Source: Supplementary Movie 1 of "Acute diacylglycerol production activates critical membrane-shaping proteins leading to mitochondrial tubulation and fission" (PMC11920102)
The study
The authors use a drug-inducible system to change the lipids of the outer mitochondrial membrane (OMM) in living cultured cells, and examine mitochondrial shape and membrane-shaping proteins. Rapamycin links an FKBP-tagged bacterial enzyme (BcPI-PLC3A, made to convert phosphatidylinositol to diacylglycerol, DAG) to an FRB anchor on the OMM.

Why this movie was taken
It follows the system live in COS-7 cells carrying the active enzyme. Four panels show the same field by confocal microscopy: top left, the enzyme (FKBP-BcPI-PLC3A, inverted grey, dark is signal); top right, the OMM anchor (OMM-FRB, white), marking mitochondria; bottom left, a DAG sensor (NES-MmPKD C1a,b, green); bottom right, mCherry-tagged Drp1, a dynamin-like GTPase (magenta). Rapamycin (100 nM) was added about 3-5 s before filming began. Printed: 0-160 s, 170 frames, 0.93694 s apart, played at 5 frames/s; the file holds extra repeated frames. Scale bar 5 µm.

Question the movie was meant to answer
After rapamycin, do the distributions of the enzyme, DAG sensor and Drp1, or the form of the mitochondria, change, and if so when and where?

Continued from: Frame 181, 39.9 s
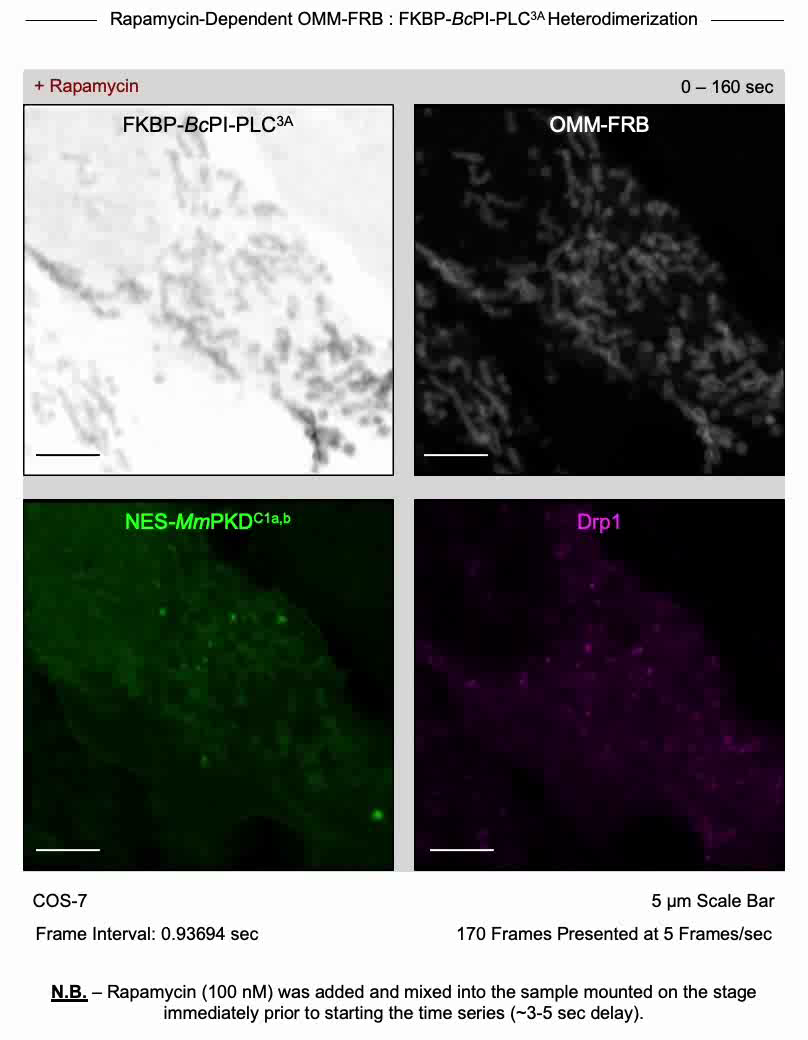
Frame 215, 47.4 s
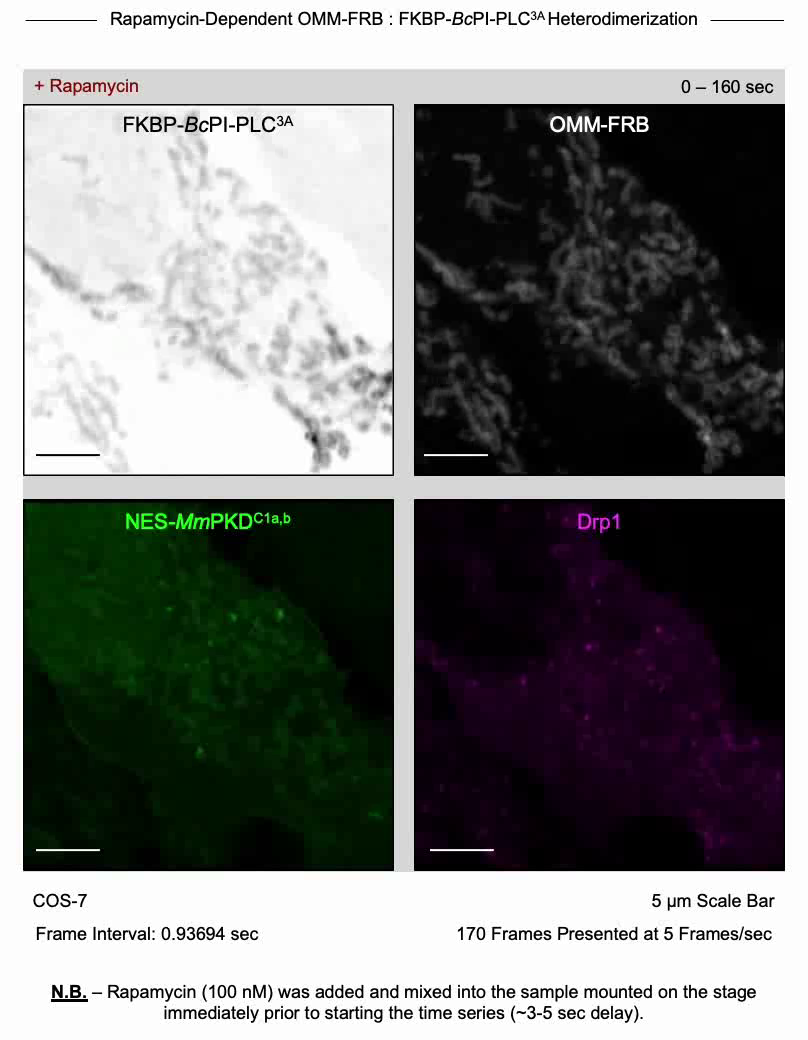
The mitochondria are now curling and rounding as well as breaking into shorter pieces. Curved outlines and partial loops are clear in the interior, and toward the lower right several short pieces become rounded with pale centres, in both the PI-PLC and OMM-FRB signals. These are probably bent or swollen mitochondria outlined by their outer membrane. Most of this detail arrives in one step near 43-45 s, when the image refreshes, so its true speed is unknown. The gap along the lower margin persists, supporting a real separation there.

The PI-PLC keeps rising slowly on the OMM, with dense spots in the bundle and near the right margin that OMM-FRB partly shares, so overlapping mitochondria may explain them.

The sensor-bright body at the right margin fades sharply from about 44 s. OMM-FRB fades there with it and the enzyme weakens, so this mitochondrion probably moved out of focus; its DAG need not have been lost. In the interior the mottled sensor signal follows OMM-FRB weakly, so low-level DAG there is likely, while the trace on the bundle is weaker than at 10 s.

Drp1 puncta rearrange, with several clearer in the upper interior, yet show no secure net gain or gathering at the rounded bodies.

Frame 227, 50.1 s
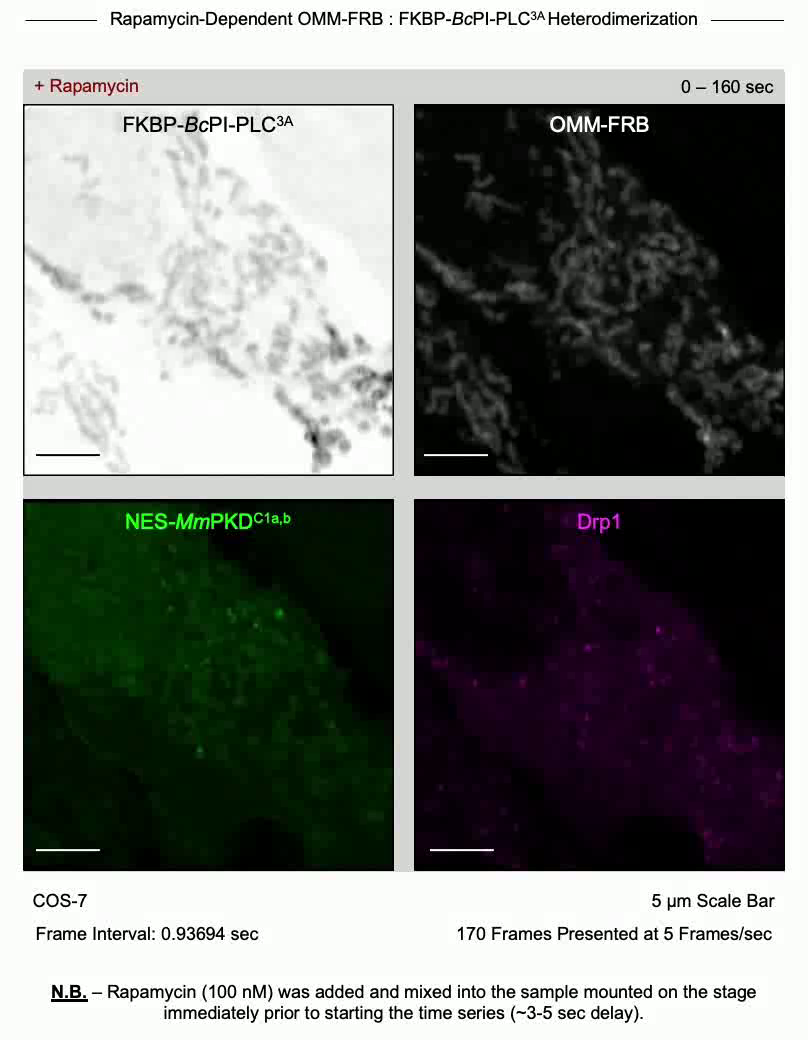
The mitochondria keep their new curled and rounded form over these 3 s, with no further division that can be followed. The short bodies toward the lower right and the round ones beside the tapering bundle stay in place in the PI-PLC signal, and the gap along the lower margin remains open. Their persistence makes a momentary focus change less likely, although some pale centres blur, so whether these bodies are swollen or bent is still undecided. Interior loops and the wavy strands in the lower-left cell shift only slightly, probably through ordinary cytoskeleton-based movement.

The PI-PLC stays captured on the OMM, and any gain over so short a time is small. The bright DAG-sensor body at the right margin is now almost gone and OMM-FRB is weak at the same place, which favours a DAG-rich mitochondrion leaving the focal plane over loss of its DAG. The interior mottling also weakens a little, while the brightest resting punctum persists.

Several Drp1 puncta in the upper interior dim, but the brighter ones hold position. The dimming accompanies a general loss of fine detail, so further release from the OMM cannot be inferred here.

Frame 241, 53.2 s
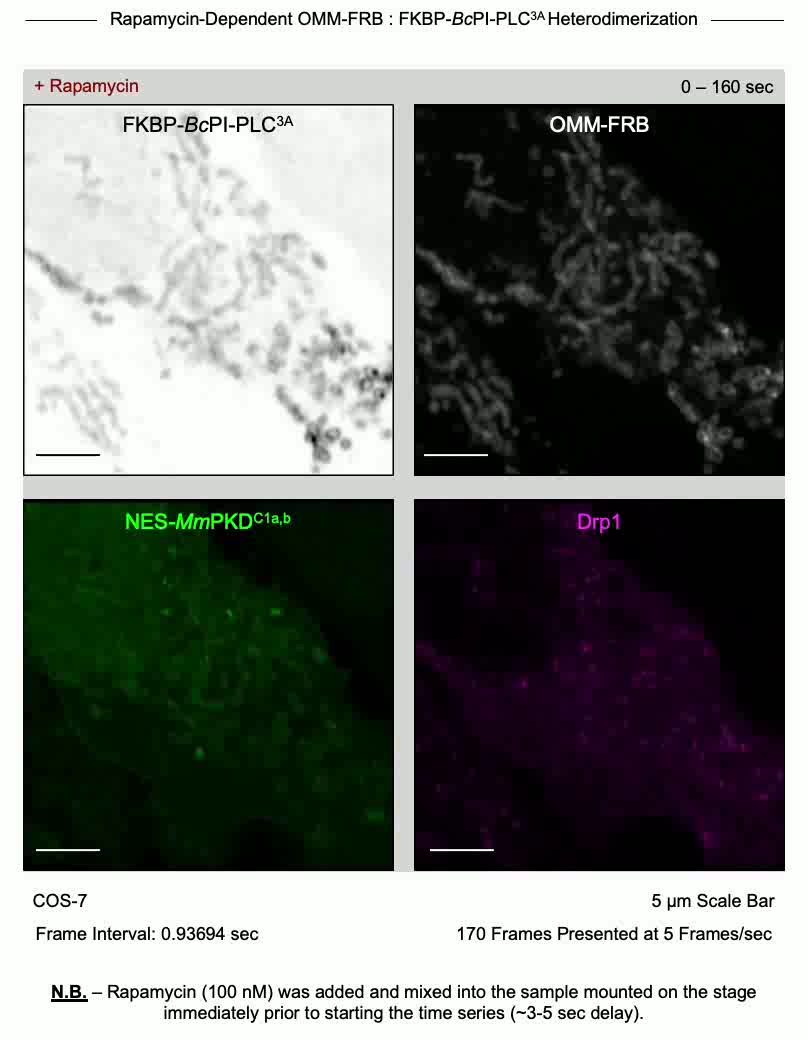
The mitochondria nearest the lower right are rounding further, and several now read as closed rings with pale centres in both the PI-PLC and OMM-FRB signals, about 1 µm across. A thin tubule is too narrow to show its two outer-membrane walls separately, so this favours swollen, rounded bodies, although a small tubule curled into a doughnut could look the same. The rings come into focus over several frames as the image sharpens, so their apparent speed is unreliable. The effect is regional: the lower-left cell keeps long wavy strands and the interior keeps curved tubules. No individual division can be followed.

The PI-PLC is densest on these lower-right bodies, which have carried more enzyme than the interior from the start, so the region that captures most also rounds first. The DAG sensor shows short streaks along interior tubules and a faint spot near the rounded group, probably local DAG. Its weak trace has faded on the bundle and lower-right mitochondria but remains clear in the interior, and it does not stand out on the rings.

Drp1 puncta remain near the rounded group and along the upper-cell edge, while a bright interior one dims. No encircling assembly is visible.

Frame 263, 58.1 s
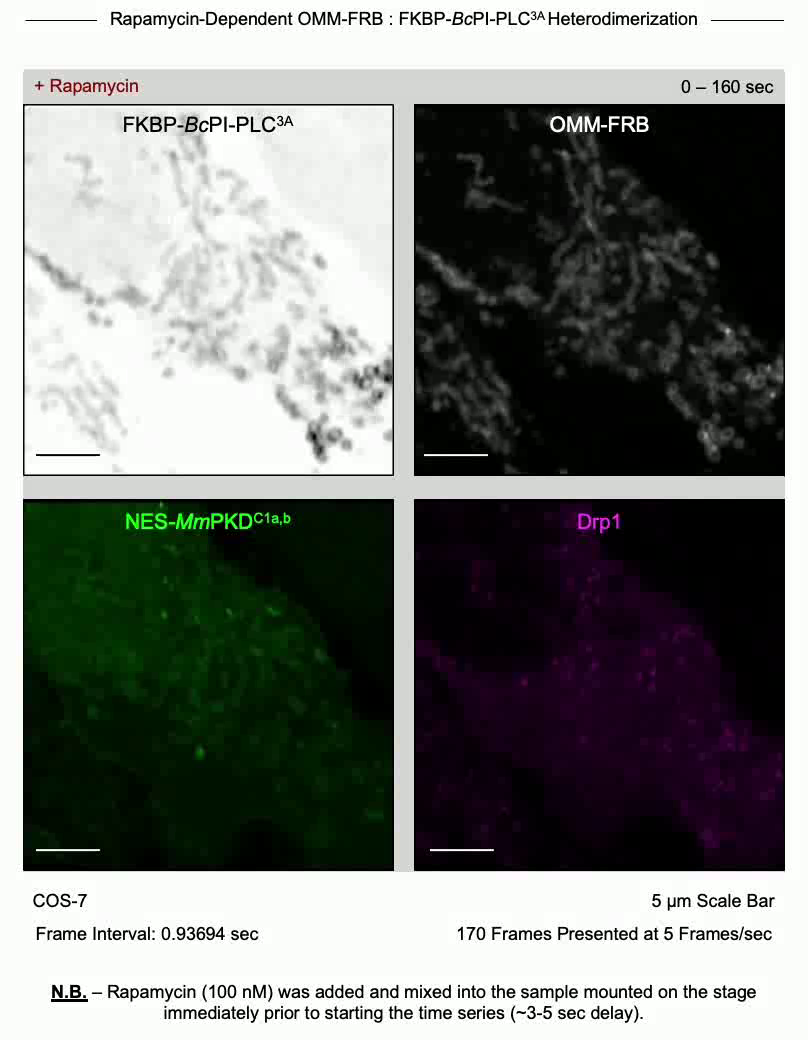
The mitochondria in the lower interior are now breaking up or rounding as well, so the shape change no longer looks confined to the lower-right group. The curved tubules beneath the interior loop give way to short pieces and dots along the cell's lower edge, in both the PI-PLC and OMM-FRB signals. The pieces persist for the last few seconds, but they appear together in one image refresh near 55 s, so the true speed and any individual scission cannot be read. Longer tubules remain in the upper interior and the lower-left cell, so the response is still uneven.

The rounded bodies at the lower right hold their place, with a few pale centres still visible. The PI-PLC is still creeping up on the OMM, though the peripheral mitochondria are close to their ceiling.

The DAG sensor shows small spots and short streaks in the interior and along the upper-right edge. The interior signal follows OMM-FRB weakly, probably low-level local DAG, but it outlines no rings.

Drp1 puncta rearrange: several are clearer in the right interior and near the rounded bodies, while the lower interior shows few. Drp1 gathering at the new breaks is therefore not visible, though brief or dim assemblies could be missed.

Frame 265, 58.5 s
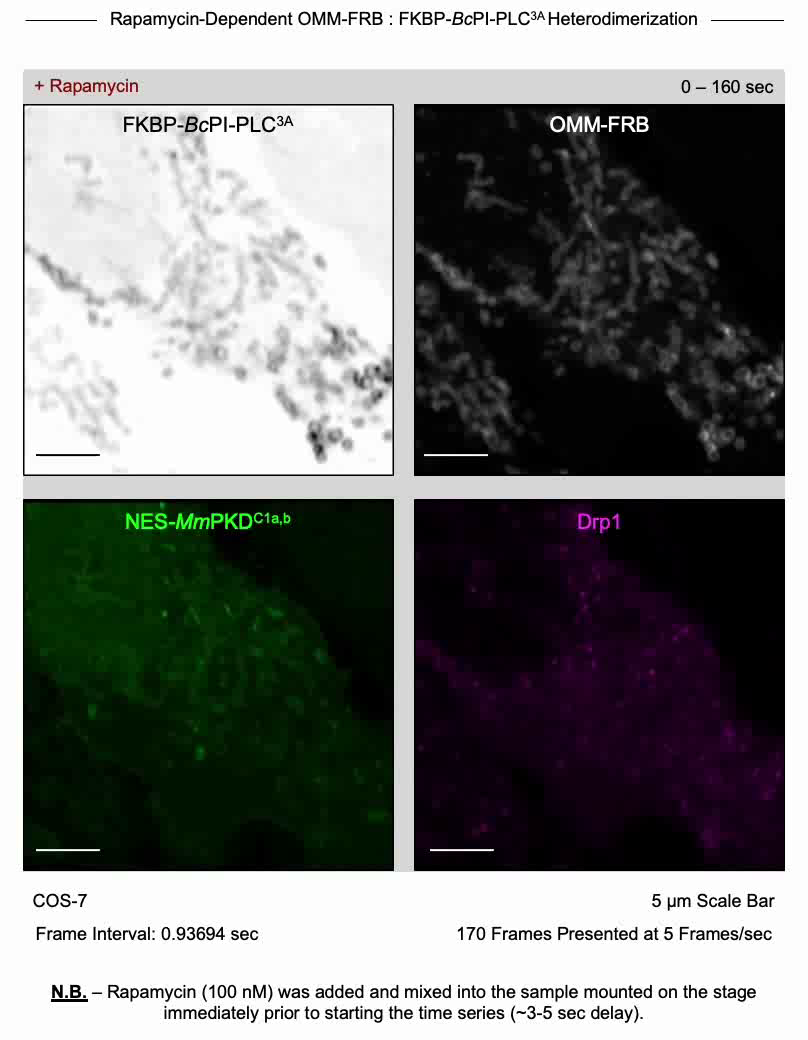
The mitochondria did not measurably change over this 0.4 s, which is less than one acquisition interval, but sharper detail clarifies the form they have already taken. In the lower interior, several of the pieces that looked like dots now read as small rings with pale centres, in both the PI-PLC and OMM-FRB signals, like those at the lower right. This makes rounding there better supported than simple breakage, although swollen bodies and tightly curled tubules still cannot be told apart. Longer tubules remain in the upper interior and the lower-left cell, so the response is still uneven.

The PI-PLC stays on the OMM without further gain. The DAG sensor shows more short interior streaks and a spot in the left interior. These arrive with the same image refresh, so they are not evidence of a new burst of DAG; the weak trace on interior tubules continues, and no ring stands out. Some Drp1 puncta dim while others become clearer in the upper interior; this is within flicker, and none gathers at the rounded bodies.

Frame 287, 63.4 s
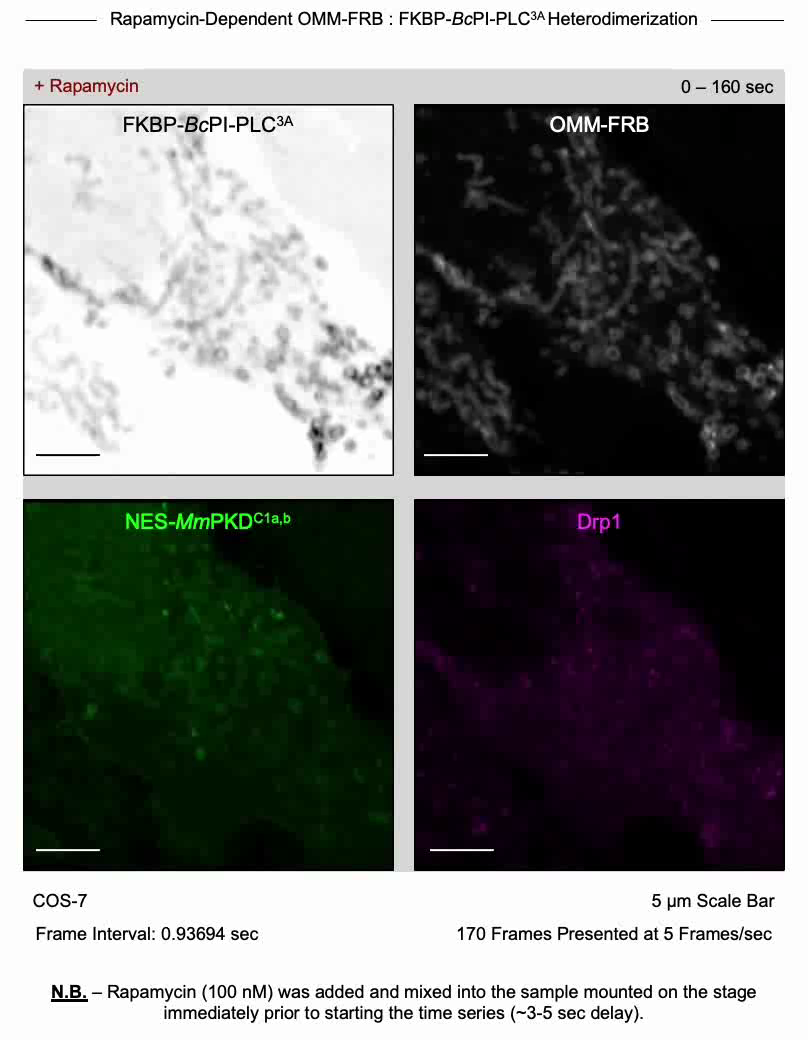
The mitochondria of the right interior are now shortening as well, while the long tubules deeper inside hold. A fan of straight rods there persists until about 60 s, then reads as short pieces and dots in the PI-PLC signal. OMM-FRB changes less clearly and still shows some elongated rods, so breakage is possible but focus or compression could exaggerate it. The arc-shaped interior tubule and the lower-left cell's wavy strands remain, so the response stays uneven.

The rings at the lower right and along the lower interior persist, making a passing focus effect less likely. One elongated body on the lower margin now shows a paler core between its edges, which favours swelling over curling, though two adjacent tubules could look similar.

The PI-PLC stays on the OMM. DAG-sensor spots sharpen near the upper-right edge while several interior streaks weaken, and none outlines a ring. Several upper-interior Drp1 puncta fade with fine detail, and none visibly gathers where the rods shorten.

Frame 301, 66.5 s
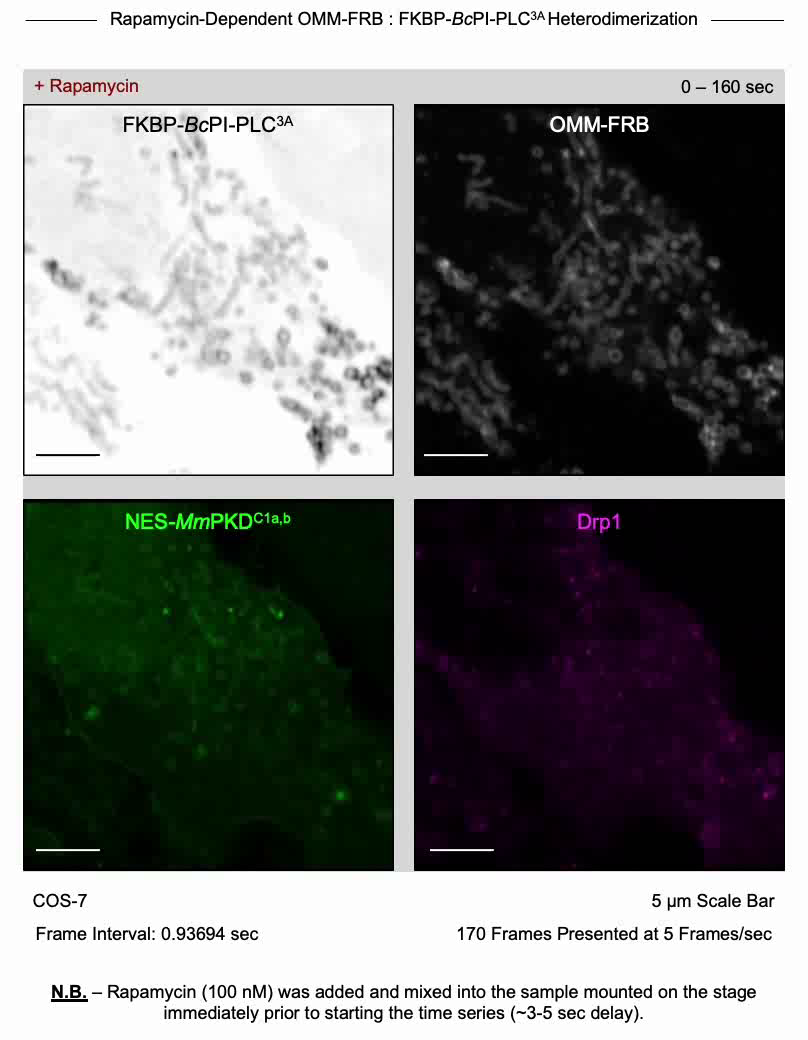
The mitochondria keep rounding and shortening, and the right interior now agrees better between markers. Where OMM-FRB still showed elongated rods, it now shows mostly short pieces and small rounded bodies, as the PI-PLC already did. The interior arc also loses its upper part in both signals. Detail sharpens abruptly in the last half second, so the speed and any scission remain unreadable. The lower-left cell keeps its wavy strands. The elongated body on the lower margin has lost its clear pale core, weakening the earlier case for swelling there.

The PI-PLC stays on the OMM without clear further gain. A DAG-sensor punctum appears near the rounded lower-right group by about 65 s and brightens. OMM-FRB and a weaker enzyme signal rise at the same spot, so it is probably a small round mitochondrion coming into view with DAG on its OMM, rather than a vesicle. The sensor also traces a thin line along the cell's lower-left edge, as it has since the first seconds, perhaps plasma-membrane DAG or simply a membrane fold.

A few upper-interior Drp1 puncta return with the sharper detail, but bright puncta are still only about a third as many as near 5 s; none visibly encircles the rounding mitochondria.

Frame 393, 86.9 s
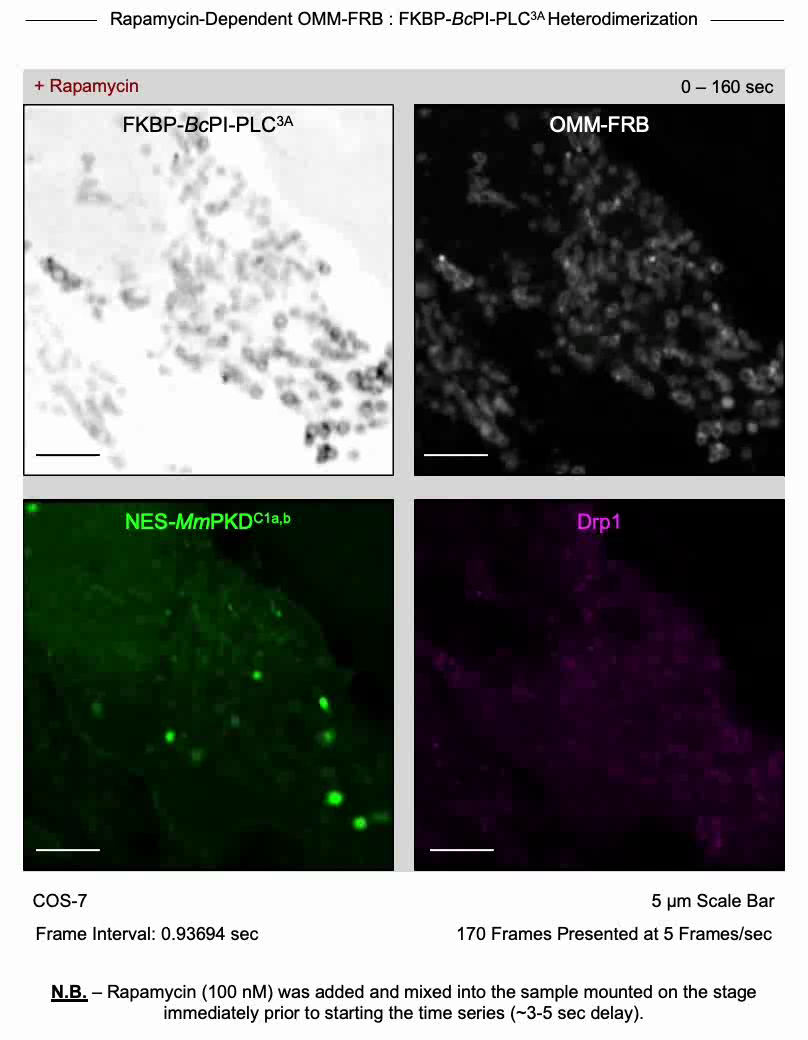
DAG is now accumulating strongly on a few individual mitochondria. The DAG-sensor spot beside the rounded lower-right mitochondria stays near its place and grows to about 1 µm, and by about 83 s its rim is brighter than its centre, as expected of a coat on a round OMM. Others appear along the right margin by 73-77 s, in the interior around 80 s, then again at the lower right, making about half a dozen. Most coincide with round OMM-FRB bodies, so sensor-positive vesicles are less likely. The weak sensor trace on the other mitochondria fades in the interior over the same period, perhaps as bright bodies begin to draw on the free sensor.

Mitochondrial tubules keep shortening. The long interior tubules give way to short pieces and rings in both OMM markers, the tapering bundle resolves into separate rounded bodies, and the lower-left cell's strands look more broken. The PI-PLC on them approaches a plateau, with about a tenth more contrast than at 66.5 s.

The remaining Drp1 puncta thin slightly into a more even signal from about 73 s, a small step after the larger loss of the first 15-30 s. The total Drp1 signal changes little, which favours dispersal over bleaching, although compression still hides dim puncta.

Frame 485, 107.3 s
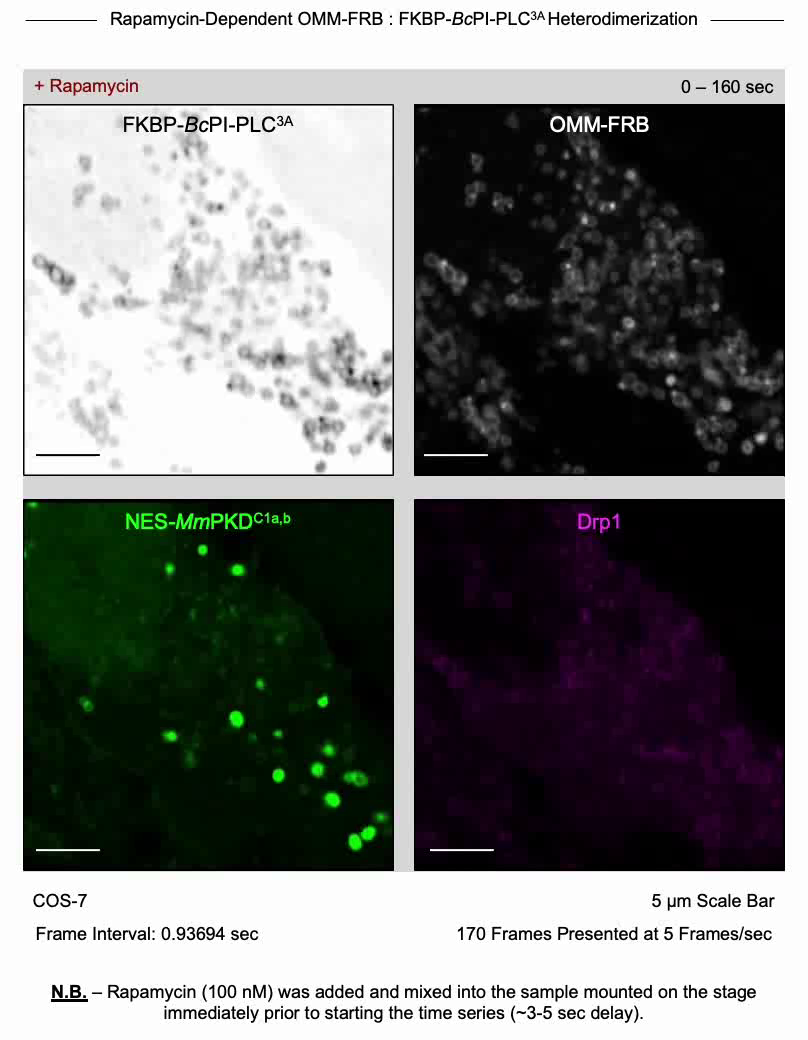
DAG is now building up on individual rounded mitochondria, one after another. DAG-sensor bodies more than double, to about sixteen: new ones light up in the interior and at the right margin by 90-94 s, then at the cell's upper end from about 100 s. Most brighten within a few seconds and stay lit. One at the right margin begins as a ring around 90-94 s, and nearly all match round bodies in OMM-FRB and the enzyme, so the sensor probably coats whole OMMs. The OMM-FRB match is partly inflated, because that signal tends to brighten where the sensor does, perhaps through bleed-through, but the enzyme supports it independently. Most enzyme-bearing mitochondria remain unlit, so PI supply, DAG removal or sensor binding may have a threshold. The cytosolic sensor pool falls by nearly a fifth as these bodies load.

The mitochondria are nearly all short or round now; the upper interior resolves into separate rings and the lower-left cell's strands into clusters of rounded pieces. Rounding thus precedes strong sensor capture, but not the weak sensor trace already on many mitochondria.

The PI-PLC has reached its plateau on the OMM. Drp1 stays largely diffuse without gathering at the lit bodies. Its lasting loss of puncta favours dispersal, though compression limits that reading.

